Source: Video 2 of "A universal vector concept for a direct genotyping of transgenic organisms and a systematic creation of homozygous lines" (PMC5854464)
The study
The authors design a Cre-Lox vector with two eye-colour fluorescent markers, meant to let the genotype of transgenic animals be read by eye, and test it in the red flour beetle Tribolium castaneum. They also make lines intended for live imaging of embryos.

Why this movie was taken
It is a long-term recording of one living embryo from a homozygous line, AGOC{ARP5'#O(LA)-mEmerald} subline #1. The line carries green fluorescent mEmerald fused to Lifeact, a peptide that binds filamentous actin, under the actin-related protein 5 promoter; brightness therefore depends on both promoter activity and actin. It was filmed by light-sheet microscopy, shown in greyscale. Four panels show the same embryo from 0° (ventral), 90° (lateral), 180° (dorsal) and 270° (lateral). Each is a Z maximum projection with intensity adjustment (ZA). Embryos were about 16-17 h old at the start. Clock 00:00 to 96:00 h, one time point every 30 min, 5 frames per second. Scale bar 100 µm.

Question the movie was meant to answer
Where and when is the Lifeact signal seen in this subline as the embryo develops, and how does its strength differ between tissues?

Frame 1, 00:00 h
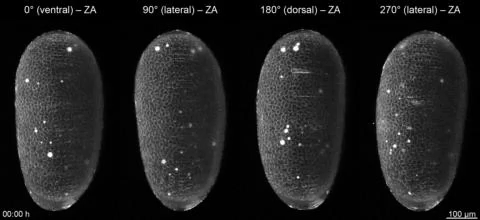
The system is a whole red flour beetle embryo, in which actin filaments shape, move and divide cells. Lifeact-mEmerald binds F-actin without being part of the filament, so its signal depends on how active the ARP5 promoter is and on how much actin a tissue assembles. The four-day recording asks where and when this subline reports actin, and in which tissues most strongly.

In *Tribolium*, nuclei multiply in a shared cytoplasm, reach the egg surface and become enclosed as a one-layered blastoderm around yolk. From other work, dorsal and anterior cells then become the extraembryonic serosa, while ventral and posterior cells form the germband and amnion. Gastrulation, germband extension and retraction, and dorsal closure follow.

The embryo is now at blastoderm stage: a fine mesh of signal surrounds small dark centres, probably nuclei, across the surface in all four views. Spacing looks similar ventrally and dorsally, with no fold or condensed germband, so the serosa and germ rudiment are not yet visibly distinct. Signal is already present; it could be maternal, zygotic or both. Because the intensity adjustment keeps overall brightness nearly constant, only contrast between neighbouring tissues can be read, not absolute strength. The darkening along one flank recurs in every view, so it reflects uneven optical detection rather than tissue-specific expression. The scattered bright spheres do not follow the cell mesh and cannot be assigned to cells.

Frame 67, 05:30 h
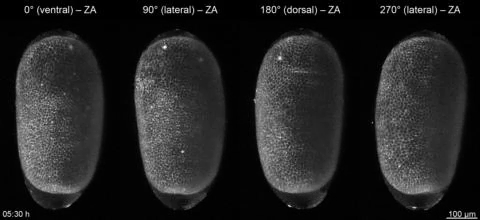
The blastoderm has added cells, pulled away from the egg poles and begun to differ by region. Between about 00:30 and 02:00 the Lifeact mesh becomes clearly finer almost everywhere, its spacing falling from about 12 to 10 µm, consistent with a round of near-synchronous division, although individual mitoses are not resolved. Cell outlines then sharpen over several hours, which fits cortical actin accumulating as cells become enclosed.

A gap opens at the anterior pole within an hour. The posterior surface retracts later, mainly after 03:30, leaving a flattened tissue end well inside the eggshell. Contraction of the actin-rich surface layer probably helps, but loss of fluid or yolk volume is also possible.

By 05:30, posterior and ventral cells form a denser, brighter field, while anterior cells appear dimmer and more widely spaced. This is probably the germ rudiment separating from presumptive serosa; in *Tribolium*, serosal cells stop dividing while rudiment cells divide again. No gastrulation fold is evident yet.

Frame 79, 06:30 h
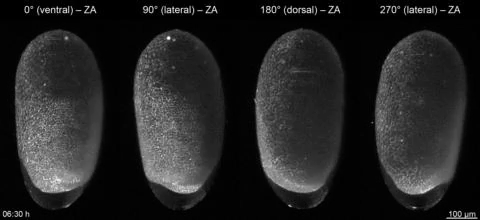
The embryo is now visibly splitting into germ rudiment and serosa. Within about an hour the anterior and dorsal cells lose much of their bright Lifeact mesh, while ventral and posterior tissue stays bright. The border is now sharp, crossing the ventral side and slanting toward the posterior on the dorsal side in the lateral view. This supports the earlier regional reading. The serosal cells are probably flattening and spreading, leaving less cortical actin per area, though lower reporter expression could also contribute.

Rudiment cells form a finer mesh, consistent with further division and tighter packing. Signal concentrates at the posterior end, whose outline becomes oblique and slightly indented by 06:30. Probably actomyosin is starting to bend the tissue there, ahead of posterior invagination and amniotic folding, but no open pit or fold is resolved.

The anterior gap closes while the posterior one remains, so that earlier retraction was reversible. Spreading serosa or forward-shifting yolk could fill the pole.

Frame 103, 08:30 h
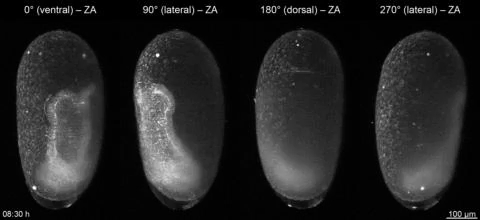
The embryo is gastrulating and folding: the germ rudiment condenses into a germband while its posterior end sinks inward. The suspected posterior indentation becomes a crescent at 07:00-07:30 and a deep curved fold by 08:00, confirming invagination. Actomyosin probably bends the tissue, consistent with strong Lifeact along the fold, although overlapping cell layers also brighten a projection.

By 08:30 the posterior germband is a diffuse glow extending to the dorsal side, its cell mesh lost, so it now probably lies deeper, beneath amnion and serosa. Tissue refills about half of the posterior gap over the same period, which fits serosa being drawn around the pole.

The rudiment narrows gradually, then within the last half hour gains a bright, continuous rim and a broad anterior end, probably a head lobe. Convergence and amniotic folding could both produce this rim. Serosal cells remain dim and widely spaced, as expected if they are flattening and spreading. Whether the serosa has closed ventrally cannot be resolved.

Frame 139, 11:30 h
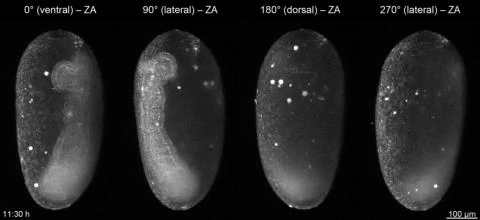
The embryo is probably covering its germband with the amniotic folds, then lengthening it. Between 08:30 and 10:00 the bright rim along the trunk breaks up, and diffuse signal fills the space between its arms from posterior to anterior. This fits a posterior amniotic fold advancing forward and closing the serosal window, although tissue narrowing could contribute and the final closure is not resolved.

The head lobe curls into a rounded, actin-rich outline that persists after the trunk rim fades, then softens by 11:30. After 10:00 the head advances faster, ending about 100 µm nearer the anterior pole, while the trunk behind it narrows to a waist. Narrowing with lengthening suggests convergent extension by cell rearrangement, probably with posterior growth; because the posterior end stays near its pole, simple forward sliding explains less.

Tissue fills the posterior gap by about 11:00. Lifeact remains strongest in the germband, while the serosa stays dim.

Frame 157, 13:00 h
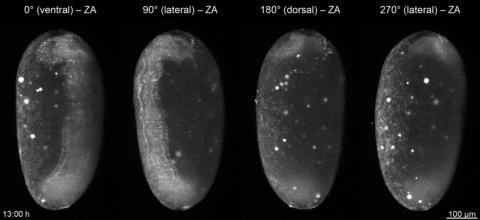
The germband is extending rapidly, and its head is now bending over the anterior pole. The head lobe advances steadily, roughly 50 µm in 90 minutes. Signal appears beneath the anterior dorsal surface from about 12:00 and strengthens by 13:00, while the lobe's rounded outline opens into a hook in the lateral view. The posterior end stays tucked around its own pole, so the tissue is lengthening rather than just sliding forward.

The broad posterior trunk narrows as the waist disappears, leaving a band of nearly even width. This supports convergent extension, probably by cell intercalation feeding tissue forward, although cell division may contribute.

A bright longitudinal line along the trunk becomes more continuous and slightly wavy. It is probably actin along the ventral midline, perhaps the furrow left by mesoderm internalisation, but a membrane fold is possible. The dorsal-facing margin is uneven by 13:00, yet distinct segments cannot be identified. Lifeact remains much stronger in the germband than in the surrounding serosa.

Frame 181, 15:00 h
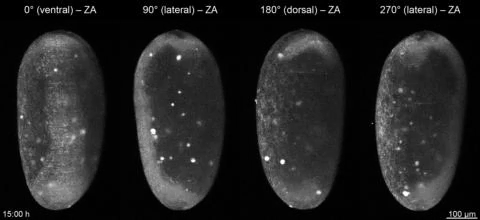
The germband is turning around the egg's long axis while its head settles over the anterior pole. Its trunk shifts from the flank toward the middle of the ventral view, thins to a rim in the 90° view, and has its posterior part wrapping into the 270° view by 15:00. Most of the turn comes after 13:30, roughly 20-30° in all. The egg outline and small marks on its surface stay put, so the embryo is probably rotating inside its shell rather than the egg being turned. Elongation forces or serosal and yolk movements could drive this, but the frames cannot separate them.

The thinning in the 90° view is therefore mostly foreshortening, not further convergence, and the midline line is carried toward the edge of that view. Head tissue now forms an arch across the anterior dorsal side, reaching both flanks, but it advances little farther toward the posterior, so visible lengthening has slowed. Lifeact remains stronger in germband than serosa; the brighter ventral trunk mainly reflects its new position.

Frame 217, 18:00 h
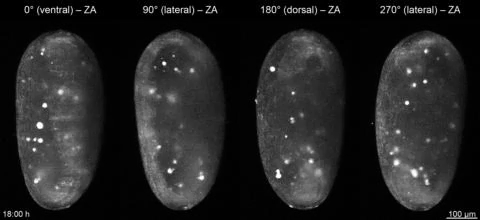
The germband is finishing its extension while its trunk begins to divide into segment-like units. Its posterior end appears as a faint rim on the dorsal side until about 16:00, then becomes a rounded lobe that advances toward the head, most clearly after 16:30. The growth zone is probably still adding tissue there, with cell intercalation helping, so the slowing noted at 15:00 applied mainly to the head end. Head tissue also spreads a shorter distance along the dorsal side, around a rounded dark gap that may separate head lobes.

The trunk shifts little after about 16:00, so the rotation has largely ended. Its even sheet develops broad transverse bands by 16:30, then narrower lines and paired-looking patches by 18:00. Actin-rich segmental furrows and early limb buds could produce this pattern, but neither is resolved well enough to count.

The serosal mesh fades on the flank, consistent with further cell flattening, although lower reporter expression is possible. The bright spheres change position between time points and remain unidentified; yolk-associated cells or granules are possible.

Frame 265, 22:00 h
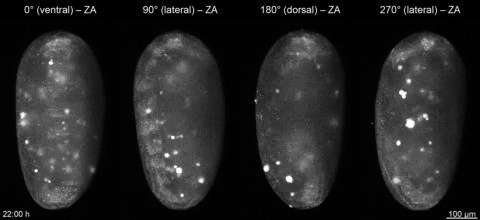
The germband is still extending at its tail while turning from a fairly smooth strip into a segmented, three-dimensional body. On the dorsal side, the tail's blurred leading edge moves several tens of micrometres toward the head, so extension continues there even as the tip probably sinks deeper into yolk; the brighter patch behind it is the part nearer the surface.

Along the trunk, diffuse patches become separate and repeated: by 20:30 the lateral view shows a scalloped row beside the ventral surface, and by 22:00 this has become rounded blocks with darker gaps. Growing limb buds, segmental furrows or both could explain them. The earlier limb-bud reading is strengthened, though individual appendages still cannot be named.

The head condenses. Its broad cap and rounded dark gap on the dorsal side give way, mostly after 19:00, to a compact, brighter patch at the anterior pole. Head lobes are probably narrowing and folding toward the midline, packing more actin-rich tissue into less area. Lifeact remains stronger in embryonic tissue than serosa. The bright spheres keep changing position and do not follow the segment pattern.

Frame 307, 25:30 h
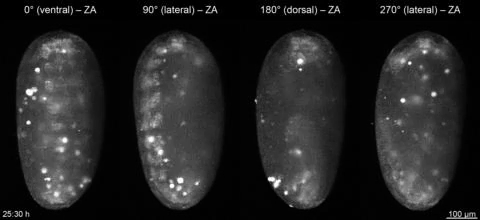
The embryo is building out its segmented trunk while its tail creeps further along the dorsal side, by roughly another 30-40 µm, so extension is slow but not finished. In the 90° view, the repeated blocks beside the ventral surface become brighter than their surroundings and more sharply separated, gradually at first and most clearly from 24:00. By 25:30 they form a nearly continuous row from behind the head to the posterior trunk, with rounded edges facing the yolk side. Outgrowing limb buds fit this best anteriorly, with segmental flanks probably adding to the row further back. Stronger Lifeact could reflect packed epithelium with more cortical actin, higher promoter activity, or tissue lying nearer the detector.

Head tissue stays at the anterior pole but breaks into brighter patches, probably growing head appendages and folding lobes. The posterior lobe still wraps onto the dorsal side, and retraction has not visibly begun.

The bright spheres cluster beside the trunk for about an hour from 22:30, then scatter, later gathering posteriorly. This mobility argues against fixed germband structures; yolk flow or migrating cells could carry them.

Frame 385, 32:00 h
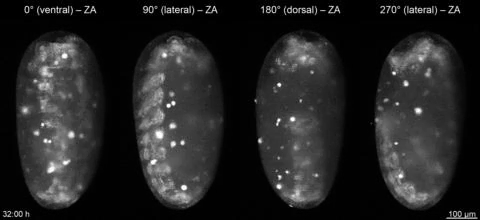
The embryo is turning its limb buds into appendages while the germband reaches its full extension. In the 90° view, the anterior trunk blocks brighten and separate from about 27:30, and by 29:30-32:00 the largest are elongated lobes slanting ventrally and posteriorly. Their size and position suggest thoracic legs, while the shorter, squarer blocks behind are probably abdominal segments. The outgrowing epithelium probably packs cells with dense cortical actin, although higher ARP5 promoter activity could add signal. The rounded edges facing the yolk are more likely segment flanks or limb bases than limb tips.

Segmental blocks also sharpen along the posterior trunk in the 270° view from 29:30, so abdominal patterning is becoming visible on the other flank too.

The head forms curled outlines, probably folding lobes or appendages, then condenses and draws slightly back from the anterior pole, leaving a dim cap by 32:00. The tail narrows; its front edges forward another 25 µm or so until about 28:30 and then holds its mid-dorsal position, so clear germband retraction has not begun. The bright spheres keep moving independently over the yolk.

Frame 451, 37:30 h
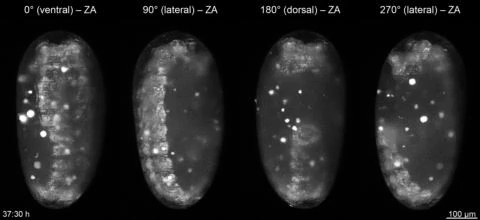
The embryo is beginning germband retraction, slowly, while its trunk organises into a continuous segmented body wall. On the dorsal side, the tail's blurred end becomes a ring around a darker centre from about 33:00 and drifts roughly 30-40 µm back toward the posterior pole by 37:30. The ring may be the proctodeum, the inward-folding hindgut opening, although a rim of tissue around the tail tip is also possible. In *Tribolium*, retraction shortens the germband through cell shape changes and rearrangement, with amnion and serosa still in place.

In the 90° view, the slanting leg-like lobes lose their dark gaps, mostly from 34:30 to 35:30, and merge into a band with a scalloped yolk-side edge. Legs are probably lengthening and overlapping ventrally while flank epithelium fills in between their bases. Posterior segments stand out more clearly in the ventral view, probably as furrows deepen.

The head becomes a broad block with a notched anterior edge, set back from the pole. Lifeact stays strongest in embryonic tissue; the mobile spheres still do not follow it.

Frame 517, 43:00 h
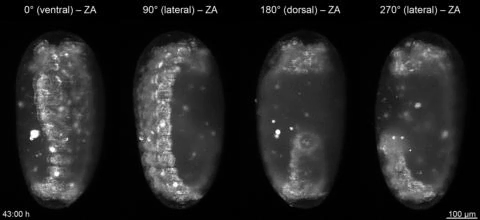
The embryo continues retracting slowly while its body wall and appendages take finer shape and its nervous system probably begins to show. The tail's ring moves about another 25 µm toward the posterior pole, at a fairly steady pace, and tightens from a loose oval into a small round rim with a central spot. This strengthens the proctodeum reading, as actin-rich epithelium probably narrows around the hindgut opening.

In the 90° view, the flank's scalloped yolk-side edge straightens from about 39:00, and brighter, regular blocks form a slightly wider band by 43:00. Flank epithelium is probably thickening and spreading dorsally a little, but the yolk remains uncovered by this bright tissue, so dorsal closure is not evident. Transverse abdominal furrows also sharpen.

From about 42:00, short bright bars appear one segment after another on the ventral side of the anterior flank blocks, inside the body. They are probably the first axon bundles of the ventral nerve cord, though muscle precursors would look similar at this stage. Small bright curls and dots also appear from about 40:00 on the ventral trunk and multiply in the head, probably actin-rich leg tips and folds in growing mouthparts. The mobile spheres become fewer, especially after 41:00, though some may simply have moved out of view.

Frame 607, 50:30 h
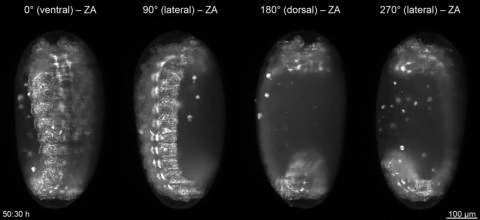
The embryo is retracting faster while its central nervous system probably starts to differentiate along its whole length. The tail moves roughly 60 µm toward the posterior pole, fairly steadily after 44:00. Its proctodeum-like ring blurs by 45:30 into a streaked, diffuse lobe, probably as the tail tip tilts or sinks deeper.

The short bright bars, first clear in the anterior trunk, brighten, pair up and spread segment by segment toward the tail, reaching the posterior segments after 48:00. A ladder-like pattern forms at the same time along the ventral midline behind the head. Seen together, a midline ladder from below and paired bars beside the ventral side from the flank fit the nerve cord, with commissures crossing and connectives running along it. Growing axons, rich in actin, probably give the signal; muscle precursors are a weaker alternative, and no contraction is visible.

In the 90° view, the flank's yolk-side edge advances dorsally about 10-20 µm, consistent with epithelial spreading as the germband shortens, though a slight rotation could contribute. The dorsal yolk remains uncovered by this bright tissue. Mobile spheres are again numerous from 44:00, so their earlier decline was not lasting.

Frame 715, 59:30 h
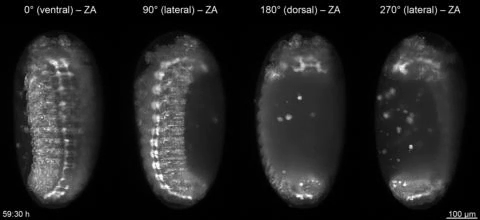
The embryo is completing germband retraction while its central nervous system becomes the strongest Lifeact structure. On the dorsal side, the tail withdraws a further 80 µm or so at a fairly steady pace and now forms a short cap at the posterior pole.

The segmental bars sharpen into paired blobs that run from head to tail, curving around the posterior pole by 56:30. In the ventral view the same structure is a midline ladder, and the two views together place it inside the body, beneath the surface, as expected for the ventral nerve cord with repeated commissures and connectives. An H-shaped signal also forms in the head from about 53:30, probably brain neuropil joined by a commissure. Axon growth packs actin-rich fibres there, but actin alone does not explain the brightness: a sibling subline carrying the same construct shows no strong cord at this stage, so local activity at this subline's insertion site probably raises expression in neural tissue.

The flank edge advances about 25 µm dorsally, and its blocks blend into a sheet with fine dorsoventral striations, perhaps stretched epidermal cells. The dorsal yolk stays uncovered by bright tissue, so closure remains incomplete.

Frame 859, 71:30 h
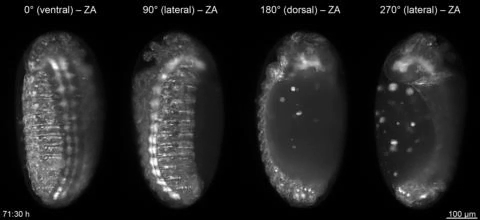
The embryo has finished retracting and is now closing its back slowly while its nerve cord consolidates. In the 90° view, the flank edge advances steadily, about 30 µm toward the dorsal midline. The left flank also thickens in the dorsal view, so body wall probably spreads over the yolk, though most yolk remains uncovered and serosal rupture is not resolved.

The ventral ladder becomes two nearly continuous parallel tracts, especially posteriorly, strengthening the nerve-cord reading; axons are probably filling the connectives. The cord's posterior end no longer curls as far around the pole, having withdrawn about 40-50 µm ventrally, consistent with late retraction or cord condensation. In the head, the H-shape thickens into an arc, perhaps growing brain neuropil.

Across the flank, transverse lines sharpen from about 65:30 into repeated stripes. A few dots or small rings lie beside them and may be tracheal openings, but they are too poorly resolved to identify. The lines could be actin-rich epidermal rows at segment furrows or transverse muscle fibres. No contraction is visible.

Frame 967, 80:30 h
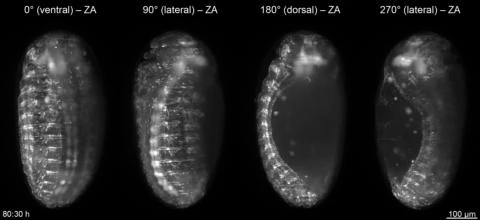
The embryo is probably shedding its extraembryonic covers, after which dorsal closure can speed up, while its body wall probably builds muscle. Until about 77:30 the flank changes little. At 78:30 the sharp edge behind the head in the 270° view begins to wrinkle, and by 79:00 a folded sheet lies over the anterior yolk. At that moment the abdomen is briefly narrower by roughly 10 µm and its tip sits a little off the eggshell; by 79:30 it has widened again and the body fills the shell. In *Tribolium*, amnion and serosa rupture below the head and pull back dorsally, squeezing the abdomen as their edge clears it (PMC4786423). The match is good, although the two membranes cannot be told apart here.

The flank's scalloped outer surface smooths in the dorsal view, and by 80:30 it is a wide segmented band. In the 270° view the yolk window narrows to a tapered lens as the flank advances roughly 30 µm.

Flank stripes separate into brighter segmental bars, with finer oblique fibres between them and a row of dorsal blocks. This favours muscle over epidermal rows. The bars tilt at 79:00 and straighten by 79:30, as expected from the squeeze rather than from muscle contraction.

The brain signal becomes more compact, and the head's ventral outgrowths draw in. The nerve cord dims anteriorly, probably because it lies deeper or is covered by growing tissue.

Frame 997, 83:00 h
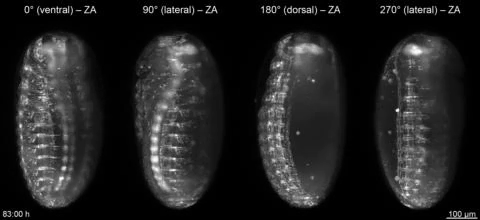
Dorsal closure is accelerating, and the body wall now advances from both sides. The flank edges in the dorsal and 270° views belong to opposite sides, and both move over the yolk at mid-trunk, by about 80 µm in the 270° view and 45-60 µm in the dorsal view; rotation alone would carry one edge forward and the other back. In the 270° view, movement is small until about 81:30, then quickest in the last hour, and the curved edge becomes nearly straight. The middle trunk therefore catches up with the ends.

Fine longitudinal lines border the yolk, perhaps an actin cable or heart precursors, which in *Tribolium* form an actin-rich row set back from the epidermal edge (PMC3828757). Near the head, a forked strand converges into a narrower edge; contracted amnion or serosa could contribute, but its identity is unresolved.

Longitudinal and transverse fibres form a repeated grid on both flanks, strengthening the muscle reading. The nerve cord looks more beaded, probably as ganglia condense. The brain signal shifts about 30 µm anteriorly and flattens into a bar, perhaps because the head tilts as the body straightens.

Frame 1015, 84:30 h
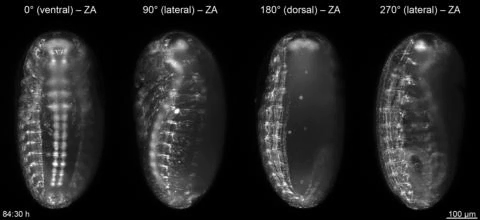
The embryo is rotating inside its shell while dorsal closure continues. The paired nerve cord drifts steadily into the middle of the ventral view, and the flank edge in the 270° view moves about 40-50 µm dorsally, mostly before 84:00. The opposite flank edge shifts slightly away from the dorsal midline, unlike in the previous interval, so rotation explains much of this movement. The larger advance on the 270° side suggests some real spreading too. Both flank edges now show dorsally near the posterior pole, converging in a V, although most yolk remains uncovered there. Such a turn during closure is uncommon, seen moderately in about 4% of *Tribolium* embryos elsewhere (PMC4786423). Body-wall muscle contraction could drive it, but individual contractions are not resolved.

Seen face-on, the cord has two rows of regular beads in the abdomen and broader, blurred bands further forward, probably abdominal and thoracic ganglia. Oblique fibres sharpen ventrolaterally in the 90° view, perhaps leg muscles. A dark-centred ring appears posteriorly in the 270° view, possibly gut, but its identity is unclear.

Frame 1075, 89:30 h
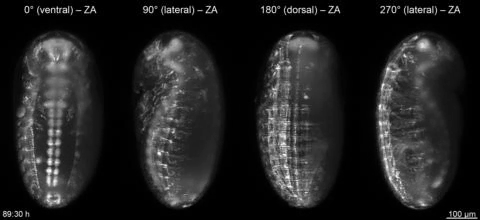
The embryo is completing dorsal closure, advancing mainly from the posterior. Most dorsal yolk is still bare at 85:00. At 85:30 a fine network of crossed fibres appears beside the edge of the opposite flank over the posterior yolk; by 86:30 it spans the yolk between the flanks, and by 87:00-87:30 it passes mid-trunk and is joined by a coarser segmental grid. By 89:30 paired longitudinal lines run near the dorsal midline, reaching the head only late. They are probably the dorsal vessel or meeting flank edges; anterior closure stays uncertain.

The left dorsal flank edge moves toward the midline while the nerve cord shifts slightly the opposite way, so tissue spreads rather than simply rotating. The 270° grid rolls onto the dorsal outline, partly through that rotation. The first mesh looks finer than the segmental body-wall grid, and in fly embryos circular and longitudinal midgut muscles form such an orthogonal pattern (PMC10508689), so visceral muscle enclosing yolk is plausible; because it starts at the flank edge, body wall is not excluded.

Abdominal ganglia look rounder, with clearer gaps, probably through condensation. Head signal forms a V, perhaps brain connectives around the foregut. A ring behind the cord, clear from 85:00, is probably the hindgut or anal opening.

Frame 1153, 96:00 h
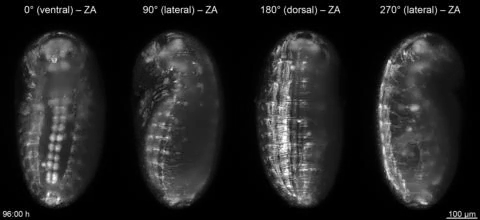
The embryo is probably finishing its anterior back closure and beginning to move with its own muscles. Between 89:30 and 92:30, segmental bars flanking the dorsal midline lines appear progressively toward the head, so body wall now probably covers most of the yolk.

From 92:30, posture changes irregularly. A row of bright transverse bars stands out on the 270° flank from 92:30, is strongest at 93:30 and has gone by 94:00. The abdominal nerve cord tilts at 93:00 and is straight again half an hour later, then tilts once more by 96:00. The longitudinal dorsal fibres turn wavy and brighter at 93:30, straighten by 94:00, then thicken and brighten again by 96:00. Such reversible changes fit muscle contraction, supporting the muscle reading, although half-hourly sampling cannot resolve twitches.

Abdominal ganglia stay distinct while the thoracic ones dim, probably covered or deeper. A small paired bright structure near the mouth, clear from about 92:30, may be mouthpart muscle or hardening mandibles, which could autofluoresce.

Hatching is not seen. Lifeact ends strongest in body-wall muscle, with the ganglia and brain also prominent, and weak over the yolk-filled interior.

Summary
The embryo builds a larva by folding, lengthening, shortening and closing an epithelial sheet around yolk, and Lifeact-mEmerald marks where actin is abundant and the ARP5 promoter is active. A uniform blastoderm (00:00) becomes finer by 02:00, then separates into bright germ rudiment and dim serosa by 06:30. The posterior end invaginates by 08:00, and amniotic folds probably cover the germband by about 10:00. The germband narrows and lengthens around both poles, turns about its long axis (13:30-15:00), and its tail keeps advancing until about 28:30. Segments and probable leg buds take shape until about 32:00. Retraction starts slowly (evident by 37:30), is fastest after 44:00 and is nearly done by 59:30, while the nerve cord appears from about 42:00 and the brain by 53:30. The extraembryonic covers probably rupture and withdraw at 78:30-79:30. Flank epidermis, which had crept dorsally, then covers most of the yolk by 92:30. Repeated fibres, probably body-wall muscle, change shape reversibly from 92:30, which suggests contraction. Hatching is not seen.

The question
The movie answers where and when fairly well. Lifeact signal is present throughout: even across the blastoderm at 00:00, stronger in germband than serosa from 06:30 (clear at 13:00), strong in head, segments and limb buds at 32:00, strongest in nerve cord and brain at 59:30-71:30, and strong in probable muscle by 96:00, with ganglia still prominent. Yolk regions stay weak apart from the mobile spheres. The intensity adjustment keeps overall brightness nearly constant, so tissues can be compared roughly within a time point, but rises and falls over days cannot be read; projection, depth and uneven detection add error. The cord signal is the telling difference: a sibling subline with the same construct (Video 3) also labels germband and muscle but shows no strong cord. Tissue strength therefore reflects this subline's insertion site as well as promoter and actin. With one embryo per subline, how typical each pattern is remains open.

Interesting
1. The germband turns roughly 20-30° inside a stationary eggshell at 13:30-15:00, before any muscle is evident. I am fairly sure of the turn. It is a normal variation: 59% of *Tribolium* embryos rotate within the serosa during early extension, by about 20-100° (PMC4786423), and the sibling embryo of Video 3 turns at a similar stage. The driving force is still unknown; tracking yolk, serosa and germband together would test which moves first.

2. Dorsal closure changes pace. One flank creeps about 100 µm between 37:00 and 73:00, nearly stalls until about 78:00, then the opposite flank covers roughly 90 µm in two hours (81:00-83:00). Just before this, a sheet behind the head wrinkles and the abdomen is briefly squeezed, as expected from withdrawal of amnion and serosa. The order is clear; that withdrawal releases the flanks is a guess. Delaying rupture while imaging Lifeact with a serosa marker would test it.

3. A crossed-fibre network appears over posterior dorsal yolk at 85:30, beside one flank edge, and passes mid-trunk by 87:00-87:30. It looks finer than the body-wall grid and may be visceral muscle enclosing the midgut. I am fairly sure of the network and unsure of its identity. Optical sections and muscle or midgut markers could identify it.

